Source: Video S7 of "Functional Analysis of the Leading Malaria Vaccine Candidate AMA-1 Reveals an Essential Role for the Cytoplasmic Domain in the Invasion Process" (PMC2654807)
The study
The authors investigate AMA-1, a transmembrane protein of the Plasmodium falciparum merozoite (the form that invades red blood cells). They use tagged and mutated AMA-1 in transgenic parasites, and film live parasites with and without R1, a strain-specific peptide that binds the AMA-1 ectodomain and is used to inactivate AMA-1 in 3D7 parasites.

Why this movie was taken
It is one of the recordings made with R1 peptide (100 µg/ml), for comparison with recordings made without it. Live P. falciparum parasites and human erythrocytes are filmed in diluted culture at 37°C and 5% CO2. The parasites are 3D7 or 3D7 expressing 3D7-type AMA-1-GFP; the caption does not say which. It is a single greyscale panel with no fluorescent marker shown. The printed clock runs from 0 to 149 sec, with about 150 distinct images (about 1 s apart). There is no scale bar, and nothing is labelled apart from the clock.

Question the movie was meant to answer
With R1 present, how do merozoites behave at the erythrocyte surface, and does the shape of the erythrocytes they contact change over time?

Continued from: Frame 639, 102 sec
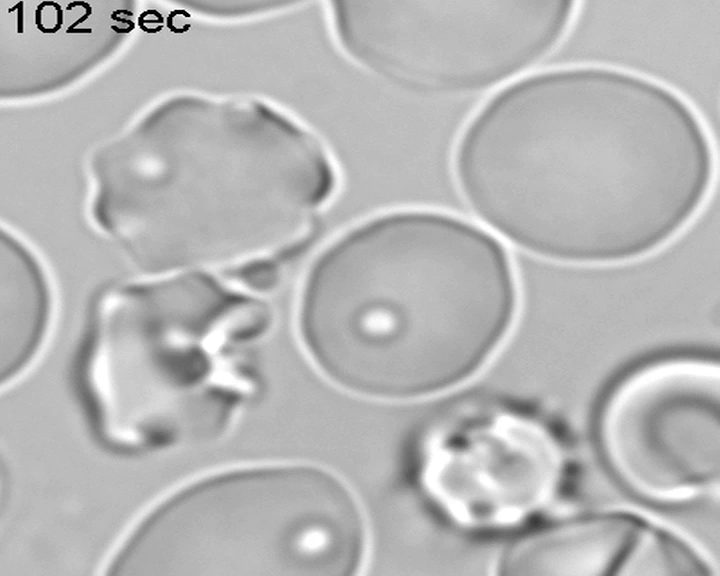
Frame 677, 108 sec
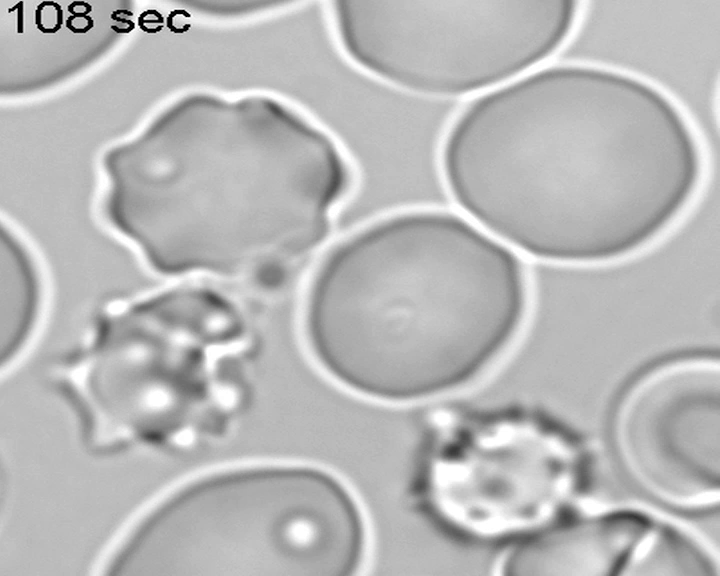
The left-hand cell now crosses from folding into echinocytosis, making it the second contacted host to do so in this film without visible entry. Knobs stand out across its face at 103 sec, then points grow around its margin, and by 108 sec its far side carries a sharp spicule well away from the notch. As in the lower erythrocyte, the response starts as a local indentation and ends as a whole-membrane change, about 50 sec after the first dent. That interval suggests a signal that spreads or builds up from the contact, such as inserted rhoptry material, which is a guess. A pale round body in its notch at 106 sec may be a merozoite or another knob.

The lower erythrocyte stays crenated, with a bright body persisting at its edge near the right-hand cell from 104 sec: a merozoite or a large spicule. The creased cell below it has carried that crease since the first image, so it is no response to this contact.

The dark body at the first echinocyte's edge stands off as a separate round particle in the gap by 107-108 sec, so it is probably a loosely held merozoite, not part of the membrane. The right-hand cell's resident merozoite fades to a faint ring. Focus shifts, but detachment or a change in depth remains possible, so this does not show entry; the host stays smooth. The first echinocyte has not recovered.

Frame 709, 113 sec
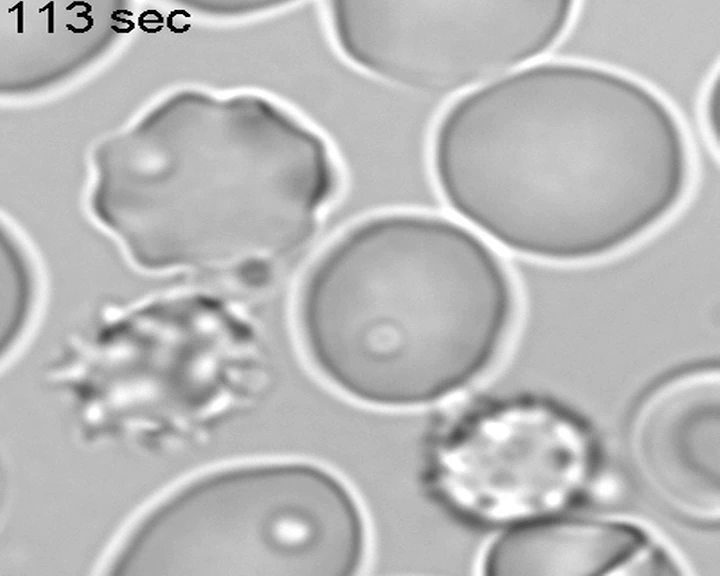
The left-hand cell's echinocytosis is maturing from coarse knobs to fine spicules, so the response now involves most of its membrane and no longer centres on the contact. By 110 sec, knobs crowd the former notch. The concave stretch of far margin still present at 108 sec breaks into short projections by 111–113 sec. This late stage would fit further volume loss or membrane-area imbalance, with calcium entry as a possible trigger, none of which is measured here. Any merozoite among the spicules is indistinguishable, so entry remains unproven.

The lower erythrocyte stays evenly crenated. A round refractile body becomes distinct beside it, near its creased lower neighbour, from 110 sec; it is probably the merozoite last followed there at 91 sec, still outside.

The right-hand cell's resident merozoite returns as a clear ring in nearly the same place, so its fading at 108 sec was probably defocus, not detachment. Its host remains smooth, showing that prolonged attachment does not necessarily trigger crenation. The first echinocyte has not recovered.

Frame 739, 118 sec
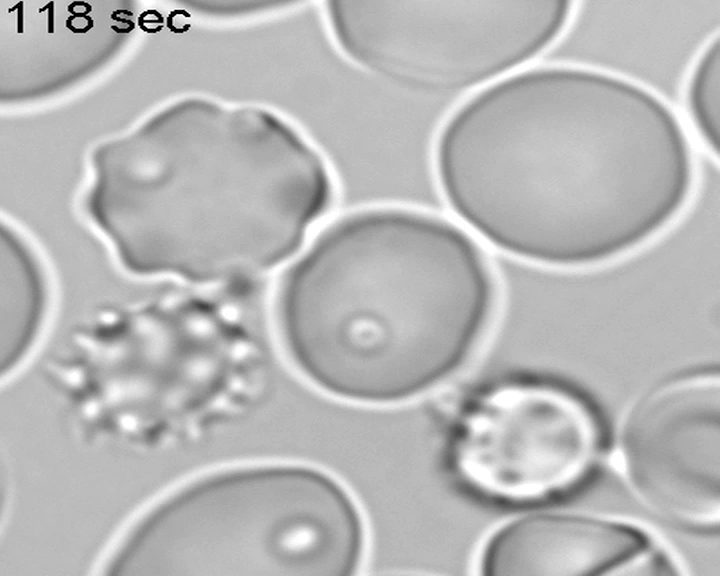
The lower erythrocyte is moving further along the echinocyte pathway: its outline rounds up as marginal projections withdraw, and by 118 sec much of its margin away from the right-hand cell has lost distinct knobs and become an almost even thick rim, with projections clearest on the side facing that cell. This suggests progression toward a sphero-echinocyte rather than recovery, which should restore a broad smooth disc, though a focus change could blur fine spicules.

The probable merozoite beside it stays at its edge as the host drifts, so it is likely tethered. By 118 sec it bridges this host and the next erythrocyte, narrowing toward the crenated cell; contact with both could stretch or reorient it, but it is still outside. The creased lower neighbour keeps its long-standing crease after a gap opens at 116 sec and shows no spicules, so brief contact with a crenated cell does not pass the response on.

The left-hand cell remains finely spiculated. The right-hand cell drifts with its merozoite in the same relative place, still smooth, and the first echinocyte has not recovered.

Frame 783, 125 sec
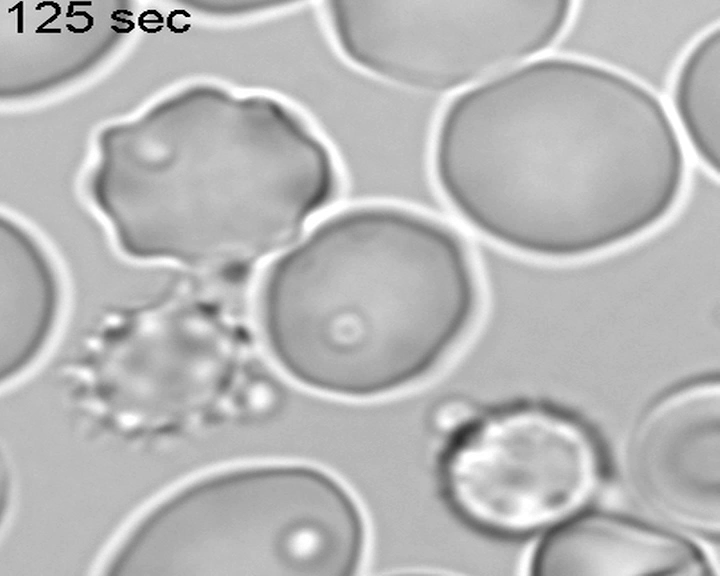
The merozoite bridging the crenated lower erythrocyte and its next neighbour loses one hold and keeps the other, so with R1 present its attachment is still reversible. It spans the gap until 120 sec. By 121 sec the crenated cell has shifted and the gap has widened. A paler, rounder body, probably the same parasite, stays at that host's edge to 125 sec, while the neighbour shows no spicules. Its pointed shape was therefore probably stretching or tilting between two adhesive surfaces, not entry.

On the host's opposite side, the body I could not identify at 108 sec sharpens into a round, refractile particle by 124–125 sec, with a dark patch at its base. A merozoite held outside is now likelier than a spicule, although rotation and focus contribute.

This host keeps its thick, nearly even rim without clear further shrinkage. The left-hand cell's spicules become finer and its body slightly more compact, and a round body at its margin may be another merozoite. The right-hand cell remains smooth beneath its parasite, and the first echinocyte has not recovered.

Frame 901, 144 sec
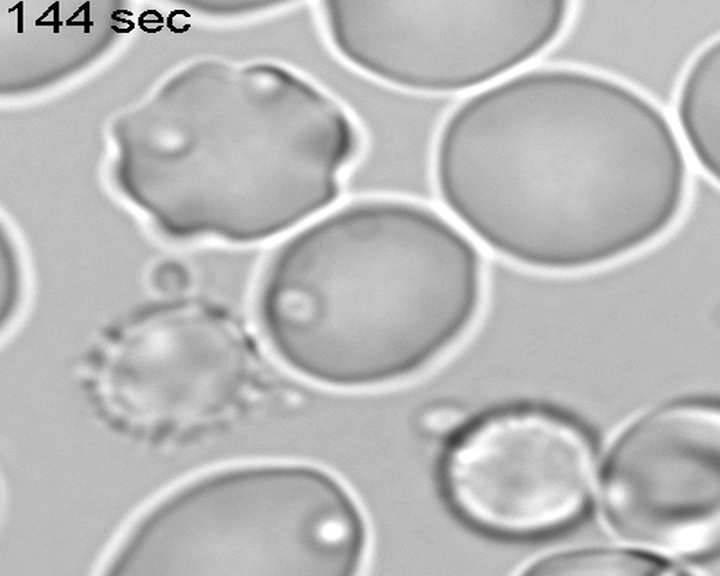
By 144 sec the parasites still slide over and hold onto hosts with no clear entry, and the crenated cells have moved further along the same path. The lower erythrocyte's rim is thicker and more even, and the left-hand cell has rounded up as its spicules shorten. Both fit progression toward sphero-echinocytes, with no sign yet of repair.

The right-hand cell's merozoite travels steadily toward the margin facing the left-hand cell while its host barely shifts, so surface sliding is likelier than host rolling. It is not a fixed junction, and the host stays smooth. A refractile body, probably another merozoite, edges similarly across the smooth cell below, where it has sat for over a minute and a half without a visible response.

The round body at the first echinocyte's edge, there since 75 sec, has crept along that margin; it is intermittently visible after 136 sec, and a similar body lies free in the gap beside the left-hand cell at 144 sec. It is probably a merozoite letting go of the echinocyte without entering.

The body on the lower erythrocyte's outer edge lengthens away from it, either tilting or stretching a tether. On the opposite side, a bright body lies at the contact with the next erythrocyte and overlaps its outline by 140 sec, but the cells now touch, so entry cannot be inferred. The left-hand cell's marginal body is no longer distinct. The first echinocyte has not recovered.

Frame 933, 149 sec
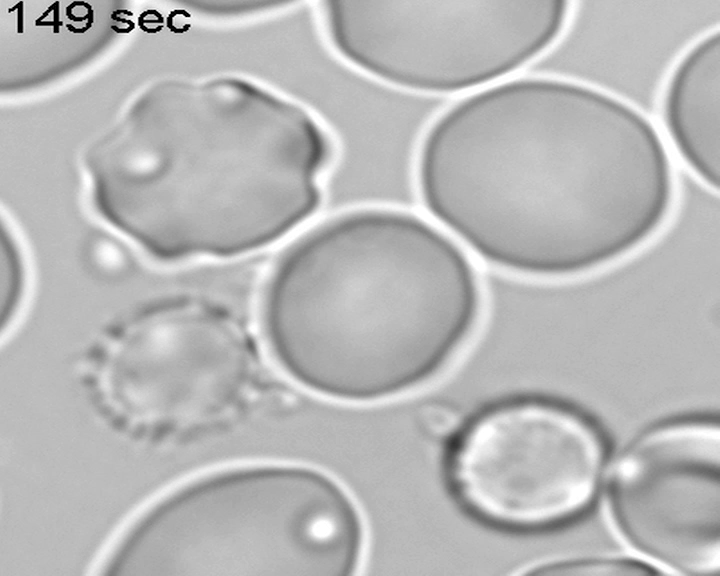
The right-hand cell's long-resident merozoite leaves the host's face without entering, so even its prolonged hold never became a junction. It slides to the margin facing the left-hand cell, straddles the rim at 147-148 sec and is gone from the cell's outline by 149 sec, either detached or out of focus around the edge. Its host stays smooth.

Near the left-hand cell, the round, probable merozoite seen free at 144 sec touches the spiculated margin at 145-146 sec, is free by 147 sec and lies beside the first echinocyte at 149 sec, again showing brief, reversible contact. It is probably the one that had held the echinocyte's edge since 75 sec, so a parasite can leave one host and touch a second, already crenated, without entering either.

On the lower erythrocyte, the bright body at the contact with its neighbour moves along that border as the cells shift, so it is probably a merozoite held between them; the outer body stays attached. Neither enters visibly.

All three crenated cells remain so as the film ends. With R1 present, binding, deformation and echinocytosis therefore proceed without clear entry here, consistent with AMA-1 acting at junction commitment. This movie alone cannot exclude hidden entry or later recovery.

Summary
Merozoites grip erythrocytes through AMA-1-independent ligands. In normal invasion, AMA-1 then binds host-inserted RON proteins at the junction through which the motor pulls the parasite inside. Here R1 occupies AMA-1. At 0 sec merozoites surround a ruptured schizont's hemozoin; by 34 sec they have dispersed and are binding, releasing and denting several hosts.

Two initially smooth erythrocytes change drastically. The one below the residual body is grooved by 37-42 sec, creased at 55 sec and deeply cleft at 65 sec, then studded with spicules by 101-102 sec. The left-hand cell is dented at 53-55 sec, folded by 65 sec and crenated by 103-108 sec. By 149 sec both are compact and rounded, one finely spiculated and the other thick-rimmed, like late echinocytes approaching spheres. The driver is not measured; other work favours rhoptry material released into the host membrane over calcium itself (PMC4344246). The right-hand cell stays smooth although a merozoite crosses its face and leaves by 149 sec. The cell scalloped at 0 sec never recovers. No entry is clearly visible.

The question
Partly answered. With R1 present, merozoites still attach, slide, detach and probably pull on the membrane (15-55 sec; 125-149 sec), but none visibly enters. Contacted erythrocytes do change shape: two go from smooth (0 sec) through local folding (65, 87 sec) to whole-cell crenation (108 sec), which persists at 149 sec. The response is not universal, since the right-hand cell and another below stay smooth beneath merozoites.

This fits AMA-1 acting after attachment and deformation, at junction commitment, and matches other R1 recordings, in which deformation and echinocytosis continue but invasion fails (PMC4344246). However, deep folds could have hidden a parasite, and one film cannot by itself attribute failed entry to R1. Recovery cannot be judged: the film ends about 50 sec after spicules appear, whereas in the study's untreated Video S4 a host crenated by about 94 sec begins to smooth only at about 158 sec and is nearly smooth by 174 sec.

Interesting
1. Both newly crenated hosts passed through a local fold that preceded spicules by about 50 sec. Without R1, deformation, entry and the delay to echinocytosis average roughly 50-60 sec together (PMC4344246), so the delay may be set by an event before the junction and run on without entry. The order is clear; the shared timing rests on two cells. Marking rhoptry discharge with and without R1 would test it, since earlier work already found that blocking Rh5-basigin stops crenation and chelating host calcium does not.

2. The right-hand cell resisted crenation under prolonged attachment. Its merozoite rocked and slid, so it may never have engaged apically, or this host may be less responsive. The difference is clear, its cause uncertain. Labelling the apical end and rhoptry discharge, and offering hosts of known age or basigin level, could separate these.

3. The initially scalloped cell kept coarse scallops throughout, while the other two reached fine spicules or a thick rim within about a minute of crenating. It was already scalloped while the merozoites were still clustered, so it was probably an echinocyte beforehand; a weaker trigger is possible. I am moderately confident in the contrast. Filming from before rupture, with volume measurement and longer follow-up, would distinguish them. Other work reports R1-blocked echinocytes that often fail to recover quickly, even over 30 min (PMC4344246), so follow-up should last at least that long.

